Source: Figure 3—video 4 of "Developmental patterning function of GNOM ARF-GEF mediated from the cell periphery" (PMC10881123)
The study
The authors ask where in the plant cell GNOM, a regulator of ARF small GTPases needed for developmental patterning, acts, and whether it is needed for endocytosis and secretion. They compare it with its close relative GNL1 and use gnom knockout seedlings.

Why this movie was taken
It is the wild-type control for a test of clathrin-mediated endocytosis in gnom knockouts. It shows the epidermis of the hypocotyl of a dark-grown (etiolated) wild-type seedling, a sibling from a population segregating for the knockout, with no drug treatment described. The only marker, shown in grey, is CLC2-GFP, a clathrin light chain that labels the clathrin coat. TIRF microscopy detects signal at the plasma membrane and in the cytosol just beneath it. Single panel; the printed clock runs from 00:01 to 01:40 (min:s), and the methods give 1 s intervals with 200 ms exposures. Scale bar 10 µm.

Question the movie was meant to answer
How are CLC2-GFP foci distributed at the cell surface in wild type, and how do individual foci behave over time?

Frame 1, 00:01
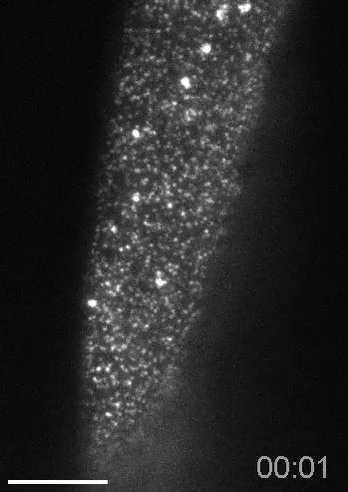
The cell under view is a hypocotyl epidermal cell, and its plasma membrane is carrying out clathrin-mediated endocytosis at many sites at once. In plants generally, adaptors such as AP-2 and the TPLATE complex gather cargo and recruit clathrin, whose heavy and light chains assemble into a coat around a budding vesicle. Budding works against high turgor without needing actin and takes about 35 s on average in hypocotyls; the released vesicle is then carried along actin and sheds its coat late or only partly (PMC13176895). CLC2-GFP reports the coat, so a focus should brighten as clathrin assembles and vanish as the vesicle leaves or uncoats. GNOM, by activating ARF GTPases, could influence this process, and this wild-type cell sets the baseline for the knockout.

At this moment, CLC2 is spread over the whole imaged surface as hundreds of small, separate foci of unequal brightness, with no obvious polar enrichment; they fade at the flanks, where the curved cell probably leaves the TIRF field. The unequal brightness fits coats at different stages, though a single frame cannot show that. About ten much brighter bodies, up to roughly 1 µm across and some lobed, are too large for single coated pits. They are probably trans-Golgi network/early endosomes, as similar large CLC2 objects are read in roots (PMC13491243), although mobile clusters of released coated vesicles are an alternative (PMC13176895).

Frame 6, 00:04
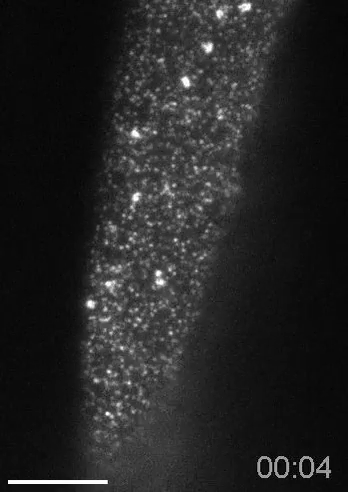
Over three seconds the cell keeps its membrane supplied with clathrin coats: CLC2 foci remain about as dense and as evenly spread. Productive coats last about 35 s on average in hypocotyls, alongside two shorter-lived clathrin populations (PMC13176895), so this interval is too short to show full cycles of assembly and departure. The fine pattern still changes noticeably. Mobile clathrin-bearing vesicles could contribute, but they are not needed to explain it: TPLATE, a marker of the endocytic sites, changes its fine pattern about as much over three seconds in a companion movie, so dim foci flickering near the noise and short-lived coats may be enough.

Most of the large CLC2 bodies barely travel, shifting by only a few tenths of a micrometre, but some reshape. One lobed body in mid-cell resolves into two touching bodies, while another near the cell's flank dims into a diffuse patch, as if it were breaking up or sinking out of the TIRF field. Reshaping fits trans-Golgi network/early endosomes, but the lack of travel means that identity still needs support: paused compartments and stable clathrin clusters at the membrane both remain possible.

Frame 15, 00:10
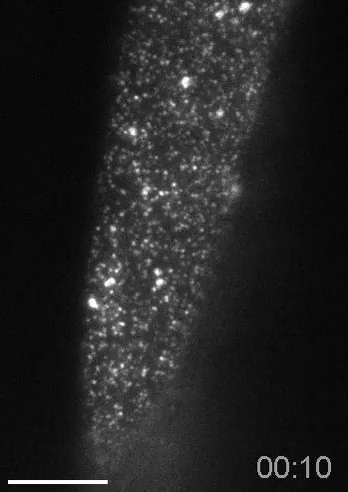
One large CLC2 body in the upper part of the cell gives the clearest sign yet of mobile clathrin-bearing compartments. It shifts by about half a micrometre and lengthens at 00:07, and at 00:08 only a faint line of signal about 2.5 µm long runs from its site toward the upper bodies. By 00:09 the line is gone and a compact spot lies near its far end. A coat cluster fixed in the membrane would be unlikely to do this; a compartment drawn out or scattered into vesicles along an actin track fits better, though the spot need not be the same material. This strengthens the trans-Golgi network/early endosome reading for that body, while a mobile cluster of coated vesicles remains possible.

The others behave differently: a touching pair in mid-cell stays almost fixed, and a body above it moves just over 1 µm, dims to about half by 00:09 and begins to recover. Near the left flank, a loose patch becomes compact and brighter; it lies about 5 µm below the one that dimmed earlier, which is itself visible again in place. Changing depth or shape would explain both.

The small CLC2 foci keep roughly the same density while their pattern changes, consistent with continued coat turnover, but six seconds is too short to establish coat lifetimes.

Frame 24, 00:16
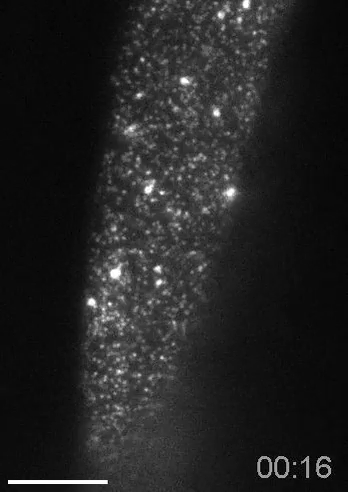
The clathrin-bearing bodies beneath the membrane keep reshaping and shifting independently of one another. On the right flank, a diffuse CLC2 haze condenses over about six seconds into a compact bright body, while on the opposite flank a lobed body rounds up, brightens and drifts about 1 µm. A body higher on that same flank loosens into a dim cluster over the same seconds. Opposite changes in one cell argue against focus drift or bleaching as the cause. Bodies probably rise toward or sink away from the membrane, or change shape, as trans-Golgi network/early endosomes do; clathrin recruitment onto them could add to the brightening. These changes take seconds, unlike the abrupt loss at 00:08, so slow local motion and occasional rapid departure seem to coexist.

The mid-cell pair separates slightly but barely travels, suggesting two tethered or paused compartments. The small CLC2 foci stay about as dense, so the membrane's overall coat supply looks steady, although individual coat lifetimes remain unresolved.

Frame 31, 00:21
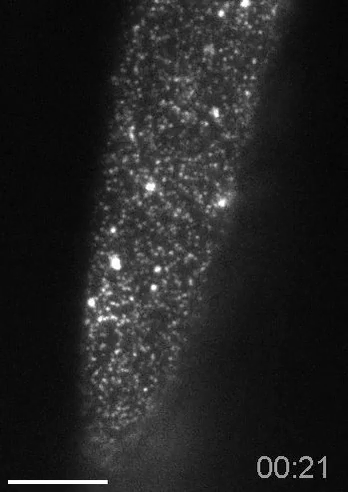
The larger clathrin-bearing compartments keep moving independently beneath a membrane that stays evenly covered in coats. One CLC2 body in the upper cell comes apart over about four seconds: it is smaller by 00:17 with dim foci below it, a loose cluster roughly 2 µm across at 00:18, and only scattered faint foci by 00:20. This is slower than the loss at 00:08 and fits a compartment fragmenting into vesicles or sinking while it spreads. A loose patch also gathers at the site vacated at 00:08. The right-flank body moves more than 1 µm inward, spreading and then recompacting on the way. The large body near the left flank drifts just over 1 µm, probably by slow actin-based motion.

In the mid-cell pair, the lower body moves away while the upper stays put, widening their gap by about 0.5 µm, so the earlier suggestion that they are tethered now looks weaker.

A small bright CLC2 focus near the left flank holds the site where signal has persisted, with brief dips, since the start. It is nearly as bright as the bodies of the mid-cell pair, so a small paused endosome fits better than a single coated pit. The many dim foci remain similarly dense, without resolved lifetimes.

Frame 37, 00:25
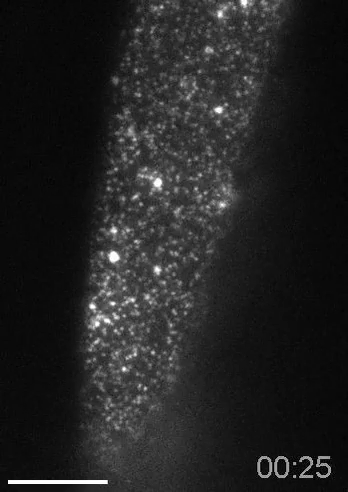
The clathrin-bearing compartments under the membrane keep changing form, and two now loosen or fade gradually instead of vanishing. The right-flank CLC2 body stays almost in place but dims over four seconds into weak foci within a haze, reversing its earlier condensation. It probably spreads or sinks out of the TIRF layer, though clathrin loss is also possible. The lower body of the mid-cell pair moves about 1 µm farther from its stationary partner and fades to the level of nearby foci, further weakening the tethering idea.

Higher in mid-cell, another body moves roughly 0.8 µm while a loose CLC2 cluster appears beside it from 00:22. This could be a trans-Golgi network/early endosome fragmenting or releasing vesicles, or a second compartment rising into view. On the upper left flank, a body that has kept its place since the start dims to about half its earlier signal by 00:25.

The small left-flank focus stays in place to 00:25 without clear dimming. Its brightness and long stay suit a small paused endosome better than a single coated pit. Overall coat density remains steady.

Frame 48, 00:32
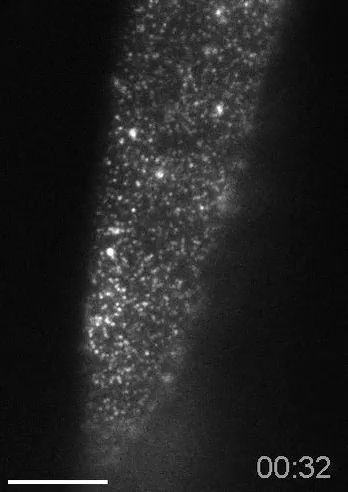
The cell lets clathrin-bearing compartments dim and brighten again at one place while others leave. On the upper left flank, the CLC2 body that has kept its place since the start is only a dim, drawn-out patch at 00:25–00:26, and a compact bright body is back at the same site at 00:27. Recovery within a second at an unchanged position fits a compartment tilting or dipping within the TIRF layer, though a replacement arriving there is possible. The stationary mid-cell partner dims after 00:29 and is gone by 00:31.

The body with a loose cluster beside it moves roughly 0.8 µm and dims while the cluster disappears, leaving release and passing neighbours unresolved. Just above the large left-flank body, the long-lived bright focus draws out by 00:29 into a streak about 2 µm long. This suggests a tubulating endosome or aligned vesicles, and makes a coated pit unlikely.

Along the lower left flank, bright small foci become clearly more numerous, about 24 by 00:31 against 16 at 00:25, while mid-cell at the same height changes little. Clathrin-bearing vesicles may be gathering there, or that flank may lie closer to the coverslip. Elsewhere small foci remain widespread.

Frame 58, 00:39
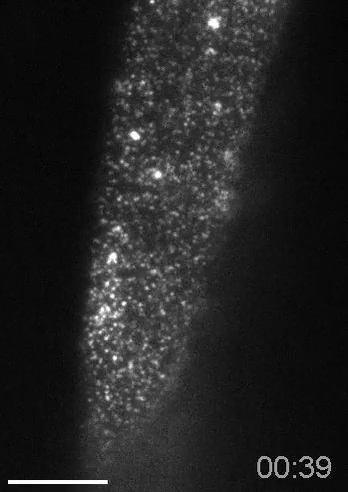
The clathrin-bearing compartments keep reshaping beneath the membrane, and one shows a change that reverses fully. The central CLC2 body loosens into a haze by 00:35, elongates at 00:37 and is compact and bright again at 00:39, almost in the same place. Clathrin loss and reassembly is less likely than a trans-Golgi network/early endosome tilting, changing shape or dipping within the TIRF layer, though rapid clathrin exchange is not excluded.

The streak near the left flank shortens to a compact spot by 00:35, then spreads into a loose cluster. A retracting tubule or scattering vesicles could do this; a long-lived tubule now looks unlikely. The large body below it drifts about 0.6 µm and becomes arched. The uppermost body moves just over 1 µm and brightens, while one at the lower right flank fades over several seconds. The upper left-flank body that brightened again at 00:27 remains parked.

The lower left flank keeps a dense field of bright foci, many beside one another, while small foci elsewhere stay similarly dense. Local gathering of vesicles, brighter coats or closer contact there could each explain this; individual lifetimes are still unresolved.

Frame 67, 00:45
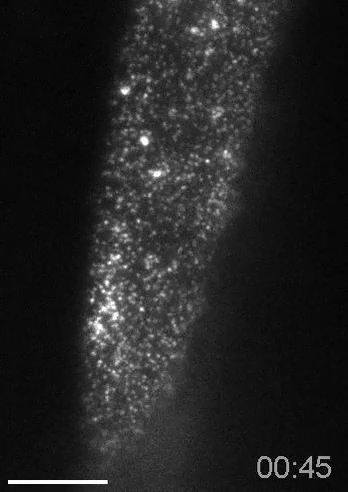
Clathrin-bearing compartments beneath the membrane switch between parking and movement. The upper left-flank CLC2 body, which has kept its place since the start apart from dimming at 00:24–00:26, stays parked through 00:43, then sets off at up to about half a micrometre per second and by 00:45 has moved about 1 µm, still compact. Release from a tether followed by myosin-driven transport or streaming would explain this, and such travel argues against a coat cluster anchored in the membrane. The arched left-flank body loses its bright form by 00:41, leaving dim foci, so it probably sank, moved away or fragmented. The uppermost body dims into a loose cluster by 00:42; two compact bodies lie there at 00:45, either from division or from a neighbour arriving. Farther down, a dim patch at the left flank condenses into a bright body, while the central body lengthens without travelling.

The lower left flank brightens further as its foci crowd together, so clathrin is no longer evenly displayed over the surface, although the number of foci detected across the cell hardly changes. Two small foci, one in mid-cell and one nearer the left flank, hold position from 00:39 to 00:43 but are no longer distinct at 00:45. This suits coats completing their cycle, though dimming near the noise is possible.

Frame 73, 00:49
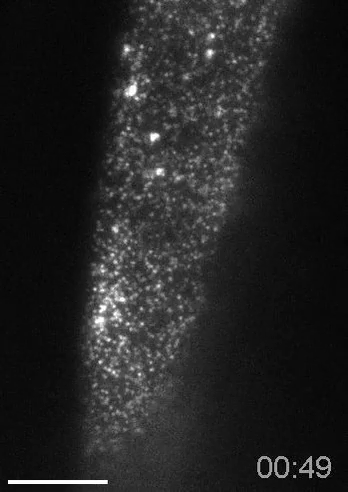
The cell moves neighbouring clathrin-bearing compartments at different speeds at the same time, so each is probably tethered to, or carried along, actin independently. The compact CLC2 body above the central one, probably the one that left its parking place before 00:45, glides steadily for about another 1 µm in four seconds. That is slow for long-range myosin-driven transport in plant cells and fits local drift or short actin contacts. The central body hardly travels as it compacts and then dims.

Near the top of the cell, one of the two bodies moves about 1.2 µm and dims, its partner fades, and a third, fainter body stays in place and brightens. This separation favours neighbouring compartments over division, but does not settle it. The left-flank body enlarges and shifts about 0.7 µm toward a loose group of CLC2 foci, which could be vesicles or endosomal fragments; fusion is not shown. A further body emerges above it by 00:49.

Small foci remain similarly dense, so surface coat supply looks steady.

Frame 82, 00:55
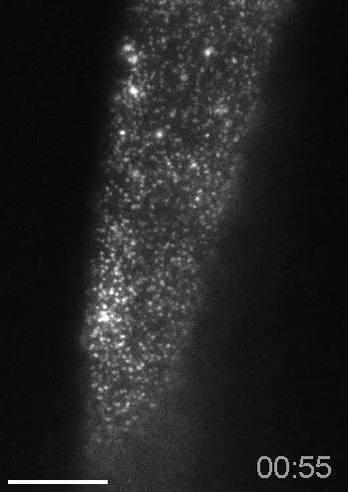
The cell still moves its clathrin-bearing compartments independently beneath the membrane. The central CLC2 body is bright at 00:49, with a haze on its left-flank side, and at 00:50 only dim foci scattered over 2–3 µm remain at its site. It probably fragmented or spread as it left the TIRF layer, since a fixed coat cluster would be unlikely to scatter within a second. A spot closer to the left flank appears by 00:52, is compact and about 2 µm from the old site at 00:54, and is dim again at 00:55. It could be part of the same material gathering again or a different compartment. The body above slows to roughly 0.6 µm in six seconds, as expected if its actin-driven glide has ended.

On the upper left flank, a second body emerges beside an existing one by 00:51 and stays. Arrival from below or splitting are both possible. In the upper cell, one of two neighbours fades while the other holds its place.

Small foci blur at 00:51, then sharpen on the left flank while the right flank hazes. This is probably a focus or tilt change, so the sparser right-flank foci and the dimming after 00:51 do not show coat loss.

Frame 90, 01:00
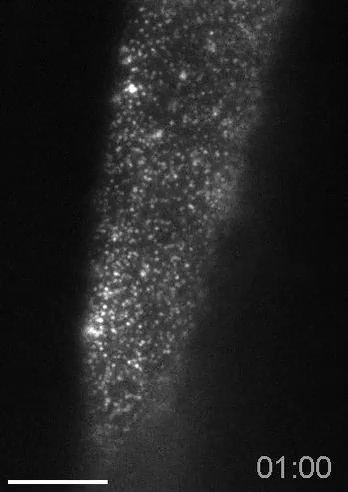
The cell withdraws or reshapes several clathrin-bearing compartments while their close neighbours stay, so local actin contacts probably decide which ones remain near the membrane. On the upper left flank, the pair of CLC2 bodies dims over about three seconds, yet one about 3 µm away stays bright and in place. That contrast argues against bleaching or a uniform focus change. In the upper cell, another body loosens by 00:57 and is a faint cluster at 01:00. The body that glided earlier is now parked but losing its compact form.

Lower on the left flank, a bright patch appears by 00:57 about 2 µm closer to the cell's edge as the former body dims, then stays put. This could be fast relocation or a neighbour surfacing. A bright spot first distinct in mid-cell at 00:59 probably moves about 1 µm by 01:00, fast enough for active transport or streaming.

Small foci remain dense where the membrane is in focus; the right-flank haze still prevents judging coats there.

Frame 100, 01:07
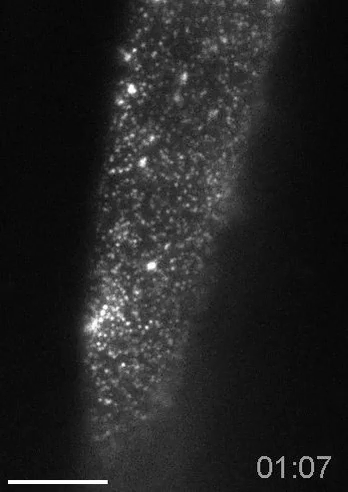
The cell brings new clathrin-bearing compartments up to the membrane and then holds them there, so the supply of visible bodies is being renewed. The modest mid-cell CLC2 spot seen at 01:00 brightens by 01:01 and grows into a compact body nearly 1 µm across. It travels about 0.9 µm by 01:02, then slows almost to a stop, adding only about 0.3 µm by 01:07. A trans-Golgi network/early endosome carried in, rising into the TIRF layer and parking would explain this, though clathrin recruitment could add to the brightening. About 3 µm from the fading former glider, another body emerges by 01:03 and stays; whether it is the same compartment is unclear.

On the upper left flank, one of the dimmed pair's sites brightens again, favouring a change in depth or shape over clathrin loss. The lower-left patch draws inward into a curved band more than 4 µm long by 01:05, then loosens among dense foci, as a reshaping endosome or gathered vesicles would.

A short row of small foci near the left flank holds position from 01:03 to 01:07, as coated pits should, but full lifetimes remain unresolved.

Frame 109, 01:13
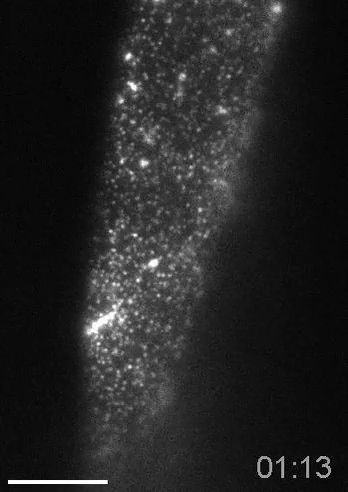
The cell gathers clathrin-bearing material into a straight, elongated array at its lower left flank, probably along an actin bundle or in a cytoplasmic strand pressed against the membrane. The loose CLC2 patch there condenses into a short band by 01:09, then lengthens inward over the next four seconds to a bar roughly 4 µm long, its outer end still at the cell's edge. Its straightness and growth from one end favour aligned vesicles and trans-Golgi network/early endosomes over clustered coats. One stretched endosome or a membrane fold remains possible.

Other compartments stay parked: the mid-cell body elongates slightly but shifts only about 0.3 µm, and the body that emerged at 01:03 holds its place. This again points to local control of movement.

The row of small foci loses its pattern by 01:09. Near-simultaneous loss is unexpected for coats cycling independently, so the earlier coated-pit reading is weaker. Foci elsewhere remain dense.

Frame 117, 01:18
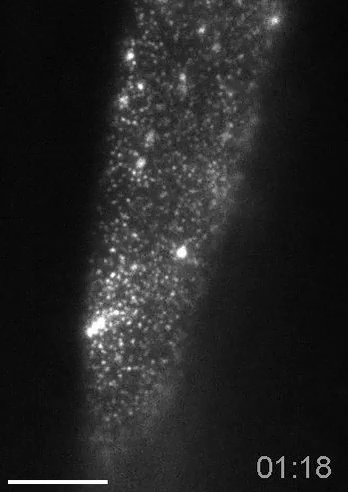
The cell brings up one clathrin-bearing compartment as another leaves. At 01:14 a CLC2 body surfaces about 4 µm from the parked mid-cell body, nearer the right flank; it brightens, rounds up and moves only about 0.5 µm. The two coexist until 01:17, so this is not one body relocating. The older body moves just over 1 µm toward the left flank, shrinks, and is gone at 01:18, probably sinking out of the TIRF layer after release from its parking site. A faint row of foci beside it at 01:16 and 01:17 points toward the newcomer, perhaps vesicles on a shared actin track, though no transfer is shown.

The bright part of the bar at the lower left flank shortens to roughly 2.5 µm, its outer end staying bright while its inner part resolves into separate foci. That favours aligned vesicles and endosomes over one stretched organelle or a membrane fold.

Small foci stay dense at the membrane, with individual lifetimes still unresolved.

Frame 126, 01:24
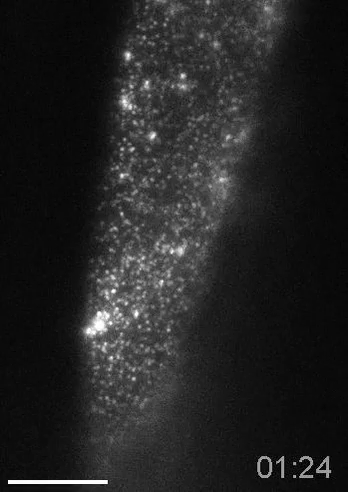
The newcomer compartment near the right flank parks and then comes apart or sinks without travelling. Its CLC2 body stays compact through 01:21, gains small foci on both sides by 01:22, and by 01:24 is a dim, loose group with foci strung toward the left flank. A trans-Golgi network/early endosome fragmenting or releasing clathrin-coated vesicles would look like this, but sinking could also expose coats already at the membrane, and no focus is seen to detach. Faint thin extensions on its right-flank side at 01:18 and 01:19, mostly lost by 01:21, could be tubules or vesicles on actin.

The former bar at the lower left flank gathers into a rounded cluster, so its alignment was temporary. A body higher on that flank loosens by 01:21 and is lost by 01:24, while its neighbour about 3 µm above elongates and then compacts, again showing local control.

In the upper cell, foci briefly line up between two compartments at 01:23, perhaps along actin; no transfer is shown. Small foci remain dense, with lifetimes unresolved.

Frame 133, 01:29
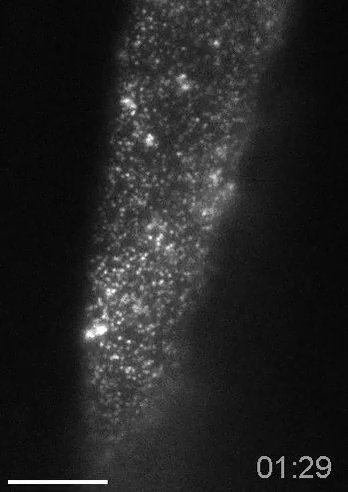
The clathrin-bearing compartment in mid-cell, toward the right flank, keeps coming apart. Its CLC2 foci draw into a tighter group about 1 µm farther inward by 01:27, stretch up the cell at 01:28, and by 01:29 form a loose group roughly 2 µm across, while the signal at its brightest point keeps falling. A trans-Golgi network/early endosome fragmenting or deforming along actin fits the tightening and stretching; sinking may add to the dimming, and scattering of a temporary cluster of coated vesicles is also possible.

The lower left cluster tightens from a rounded mass into a short, two-lobed band at the cell's edge. The uppermost left-flank body dims and blurs by 01:28 and is lost by 01:29, as if sinking out of the TIRF layer, while the compartments below stay bright. Foci again line up between two upper-cell compartments at 01:25–01:26; this recurrence strengthens the case for a shared actin track, but no transfer is shown.

Surface foci remain dense, with lifetimes unresolved.

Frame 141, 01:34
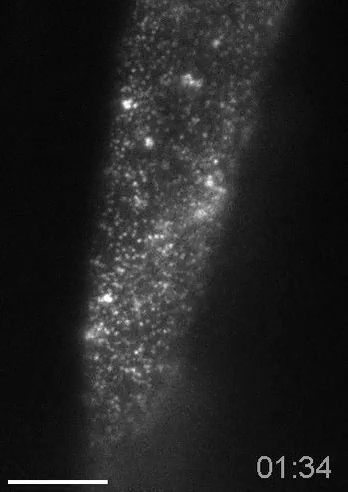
The cell takes one clathrin-bearing compartment away from the membrane at its lower left flank while another gathers about 4 µm farther up. The two-lobed CLC2 band dims by 01:31 and leaves a faint patch at the cell's edge. Meanwhile, a loose group of foci tightens by 01:31 into a compact body that brightens and shifts only about 0.6 µm. Material could have passed between them, but none is seen moving, so independent sinking and condensing is the safer reading. On the right flank, the haze resolves into broad bright clumps, probably compartments nearing the membrane or coming into focus there.

The mid-cell body does not round up again. By 01:32 a short row of small foci lies at its site, holding until 01:34, which fits fragmentation along actin or resident coats left exposed. Below it, a bright spot at 01:31–01:32 is gone by 01:34. In the upper cell, one two-lobed body swings into a different orientation, as a tethered endosome might.

Small foci blur at 01:33 and partly return at 01:34, too fast for coat loss and recovery; probably a brief focus or tilt change.

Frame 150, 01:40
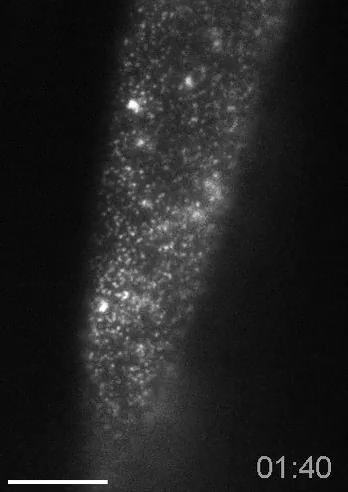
The cell ends the movie still reshaping clathrin-bearing compartments beneath a membrane densely dotted with coats. In mid-cell, the short row of CLC2 foci is lost by 01:36 as a loose patch gathers just below it; a brighter spot appears there at 01:38, and the group disperses by 01:40. Mobile vesicles or endosomal fragments now explain that row better than resident coats. Toward the left flank, a loose patch condenses into a compact spot by 01:38, while a body farther up shifts about 0.8 µm and loosens after 01:38. The lower-left body stays bright and drifts about 0.8 µm, as the faint patch below it disappears. The right-flank clumps stay broad and hazy. These opposite changes again point to independent shape or depth changes in probable trans-Golgi network/early endosomes.

Across 100 seconds, the number of detectable small foci stays within roughly a tenth of its starting value, suggesting sustained coat supply. The brightest foci crowded along the lower left flank for much of the movie, but their number there has now fallen back. Foci are less sharp after 01:33, so this late decline may reflect focus as much as biology.

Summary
The epidermal cell keeps its plasma membrane dotted with clathrin coats while clathrin-bearing compartments come and go just beneath it. In plants, coats assemble around cargo and bud inward without needing actin, in about 35 s on average in hypocotyls (PMC13176895). The number of small CLC2 foci stays within roughly a tenth of its starting value, so coat supply appears sustained, although brief blurs (00:51, 01:33) and right-flank haze limit that judgement. The larger bodies, up to about 1 µm, are probably trans-Golgi network/early endosomes, or possibly clusters of released coated vesicles. Some break up or leave within a second (00:08, 00:49–00:50), another over about four (00:17–00:20). One on the upper left flank keeps its place from the start, dims at 00:24–00:26, recovers at 00:27, and moves off after 00:43. The central body loosens and recondenses (00:32–00:39). Along the lower left flank, bright foci become more numerous by 00:31; material there lines up into a bar of about 4 µm by 01:13, then shortens and gathers into a cluster by 01:24. Neighbours often change in opposite directions, so movement is probably controlled locally, perhaps by actin.

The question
The movie answers the distribution part fairly clearly and the dynamics part only partly. CLC2 foci are small, separate and numerous, roughly 1 to 1.4 per µm² depending on how dim a spot is counted, and at first show no obvious polar enrichment. Between about 00:28 and 01:01 the brightest foci concentrate along the lower left flank; gathering of vesicles or closer contact with the coverslip could explain this, and later differences between flanks may reflect focus or tilt. Followed second by second, many foci hold position and then vanish: about a third of the brighter ones last at least 10 s and roughly one in twenty at least 20 s, far more than chance alignment gives. One probable full cycle between the lower left flank and mid-cell brightens from about 00:29, peaks near 00:45 and is gone by 00:52. These times are lower limits, because flicker and crowding break tracks, and short-lived clathrin populations are also known (PMC13176895). In the companion gnom movie foci also cover the surface and persist longer, but with one cell each and different contrast this does not establish an effect of GNOM.

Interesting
First, large CLC2 bodies park, then move off or scatter (00:07–00:09, 00:43–00:49). A companion wild-type movie of TPLATE, which marks endocytic sites, shows almost no such bodies, so they are unlikely to be ordinary endocytic sites. I am confident they are mobile and intracellular, less so of their identity or tethering. A VHA-a1 or SYP61 co-marker and actin depolymerisation by latrunculin B would test both.

Second, the lower left flank gathers bright foci before a straight bar forms there and resolves into separate foci (00:25–00:31, 01:09–01:18). Vesicles and endosomes may be aligning on an actin bundle or in a cytoplasmic strand. Confidence is moderate for temporary alignment, low for actin. Dual imaging with Lifeact would show whether a bundle lies there.

Third, short rows of small foci lose their pattern almost together (01:07–01:09, 01:34–01:36). Some may be mobile vesicles or endosomal fragments, so counting every focus could distort estimates of endocytosis. Confidence is low, because focus shifts could contribute. Imaging CLC2 with TPLATE or AP-2, which mark membrane sites, would separate the populations.

